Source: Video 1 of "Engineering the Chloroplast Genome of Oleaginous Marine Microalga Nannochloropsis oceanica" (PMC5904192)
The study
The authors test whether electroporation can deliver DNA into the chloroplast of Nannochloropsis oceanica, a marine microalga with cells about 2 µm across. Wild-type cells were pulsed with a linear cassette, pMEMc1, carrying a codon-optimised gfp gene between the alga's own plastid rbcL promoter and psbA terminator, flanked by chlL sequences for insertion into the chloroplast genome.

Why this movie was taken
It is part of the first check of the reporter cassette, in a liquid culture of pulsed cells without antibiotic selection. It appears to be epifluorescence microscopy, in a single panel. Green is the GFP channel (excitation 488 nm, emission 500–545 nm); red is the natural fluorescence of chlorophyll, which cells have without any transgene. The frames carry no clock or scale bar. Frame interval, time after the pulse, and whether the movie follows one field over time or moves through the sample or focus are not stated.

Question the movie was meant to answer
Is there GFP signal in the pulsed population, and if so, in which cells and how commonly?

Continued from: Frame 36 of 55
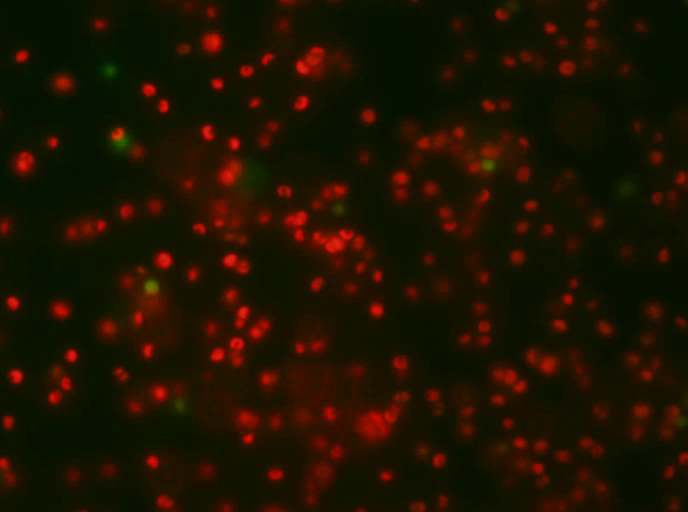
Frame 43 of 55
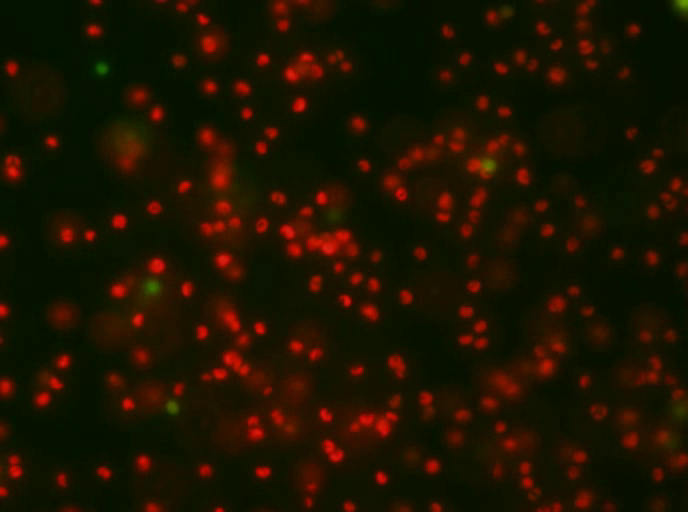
The algae are still drifting passively as focus moves on through their layers. Many loose cells shift slightly while the rim body, another mixed-signal body among clumped cells, and some neighbours barely move, so these are probably stuck or held in clumps.

The rim body softens only a little in the GFP channel and stays almost as bright, yet chlorophyll at its place falls by about two-fifths, to near the level of the haze around it. One object carrying both would be expected to blur similarly in each, so the body probably holds little chlorophyll of its own and the plastid behind it supplied most of that signal, although a focus difference between channels could contribute. The compact body nearly vanishes and the second bright one blurs with its pigmented neighbours, both probably from defocus.

The low-left body sharpens as its pigmented partner blurs; their different depths further weaken the case for attachment. A candidate near the top left becomes a crisp, cell-sized disc almost without chlorophyll, and a bright mixed one enters at the top-right corner. Candidates remain few, and bleached, autofluorescent cells remain possible.

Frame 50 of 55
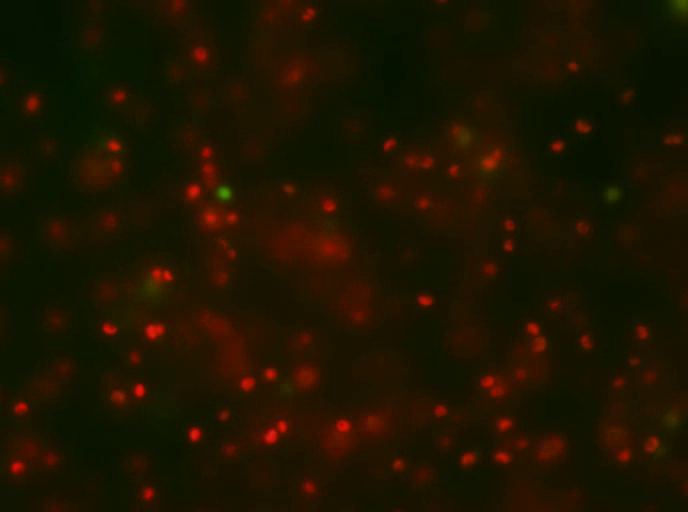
The algae remain spread through several layers, and focus jumps back toward the one where the compact body was sharp, then moves on more gradually. Many plastids blur into haze while others become crisp lobes, so fewer distinct cells means a change of depth, not pigment loss.

The compact body returns as a crisp, cell-sized disc, confirming that its near disappearance was defocus. It still shows almost no chlorophyll beside plastids sharp in the same layer, so a plastid hidden at another depth is unlikely. The second bright body sharpens briefly first, then fades as nearby plastids resolve.

On the rim, the blurred plastid blends with the GFP-channel signal, then resolves into two lobes while that signal spreads beneath them. These are therefore probably separate objects, further weakening the case for GFP in that plastid.

A dim, mixed-signal body at the right, in view since early in this area, comes back into focus away from sharp plastids. Weakly pigmented expression and autofluorescence remain possible. Candidates appear at different depths, so no single layer shows how common they are.

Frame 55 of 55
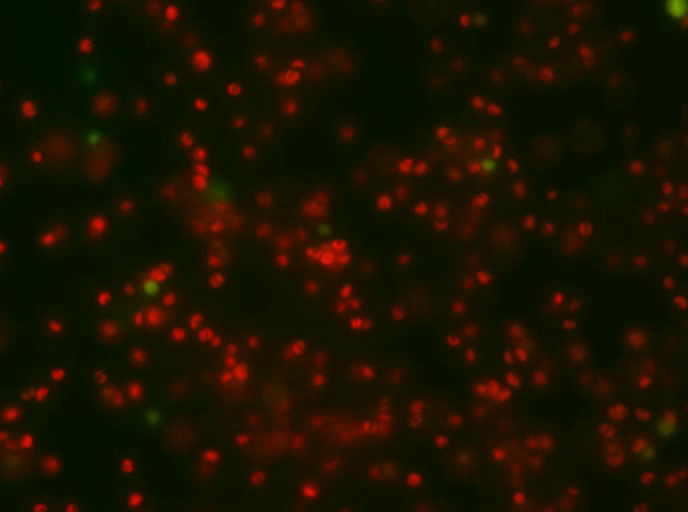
The algae stay spread through several layers. Focus first creeps, then jumps to a far more populated layer and holds there almost unchanged. Two central chlorophyll hazes resolve into a tight clump and a chain of small cells, so they were defocused groups and not leaked pigment. Over two hundred plastids show, many as cups, rings or paired lobes.

The rim body sharpens into a steady cell-sized disc with mixed signal while the lobed plastid beside it blurs. Its GFP-channel signal is hardly brighter than in frame 43, yet chlorophyll at its place is nearly double, so much of that chlorophyll probably comes from another depth or the neighbour. It shows no clear cup or lobes, unlike plastids sharp in the same layer. That fits a weakly pigmented, autofluorescent cell somewhat better than GFP in an intact plastid, although these cells are near the resolution limit. The compact body spreads into a soft disc through defocus, while the low-left body and one on the right-hand cluster sharpen.

About ten candidates, including the bright corner body, remain a few percent of visible cells. The corner body has chlorophyll-channel signal within the range of ordinary pigmented cells, so bright GFP-channel signal does not always mean missing pigment. The movie ends with GFP-channel signal present but rare; untransformed controls and molecular tests would be needed to show expression or integration.

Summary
*Nannochloropsis* carries one chloroplast per cell except around division, and chlorophyll marks it throughout as a cup, ring or paired lobes. If the cassette entered, the plastid's own polymerase and ribosomes should make GFP that stays inside the plastid. The movie shows no gain in expression over time. The non-motile cells are carried through the view (frames 2–4 and 9–10), come to rest in a probably new area (11–17), and are moved again (18–20 and 22–29). Between moves they drift and turn passively.

From frame 32 to frame 55, focus passes through several layers of cells. Plastids that smeared or blurred recovered their form, so most abrupt losses of chlorophyll or GFP-channel signal were motion or defocus. Beneath these, mean chlorophyll over the same region fades steadily by about a third from frame 11 to frame 55, while GFP-channel background does not; gradual photobleaching is the likeliest cause. A small minority of plastid-sized bodies gave GFP-channel signal. The compact one stayed almost without chlorophyll even in sharp focus (13, 25, 50). The body on the clump's rim looked mixed, but by frame 43 its chlorophyll had nearly sunk into haze while its GFP-channel signal stayed bright. No cell was seen to divide, lyse, or gain GFP.

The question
Partly answered. GFP-channel signal is present in the pulsed population (frames 1, 11, 20, 55) but uncommon: about ten candidates among 250 or so visible pigmented cells in frames 20 and 55, a few percent. In the first area only three clear ones stand among several hundred cells (frame 1). These are rough counts, because candidates lie at different depths and strong chlorophyll could hide weak GFP.

The clearest candidates have little chlorophyll (13, 25, 50); a few are mixed (17, 55). None convincingly shows GFP filling a pigmented plastid. Bleached or degrading autofluorescent cells therefore remain plausible: in a cyanobacterium, non-viable cells lose chlorophyll fluorescence and show green autofluorescence (PMC3247844). Untransformed *N. oceanica* also has a red body that fluoresces at GFP settings (PMC11211512), and no unpulsed or no-DNA control is shown. The movie cannot establish *gfp* expression, plastid localisation or chlL integration.

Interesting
First, the crispest GFP-channel bodies, the compact one and the one near the top left (43), have far less chlorophyll than a typical cell. This could mark pulse-damaged cells, or expressing cells that have lost pigment. It is not a rule: the bright corner body (55) has chlorophyll-channel signal within the ordinary range. I am confident of the pattern, but not its cause. Emission spectra, a viability dye, and cells pulsed without DNA would separate these, with anti-GFP labelling as confirmation.

Second, mixed-signal bodies such as the corner body may be an intermediate stage of plastid breakdown, or weakly pigmented expressing cells. The rim body shows how easily a plastid at another depth mimics one. Confidence is low. Confocal stacks with time-lapse of single immobilised cells would test whether both signals share one plastid and whether pigment falls as the other signal rises.

Third, many cells sit in chains and clumps, and paired plastid lobes are common. In other work, *N. oceanica* plastids become bi-lobed before dividing and daughters separate as autospores, shedding the red body with the mother wall (PMC11211512). Daughters may thus be separating incompletely, or the pulse may make walls sticky. The grouping is clear, but the cause is a guess. Comparing cluster sizes before and after pulsing, with wall and DNA stains, would distinguish division from aggregation; unpulsed cells at the same settings would show how much red-body light contributes.

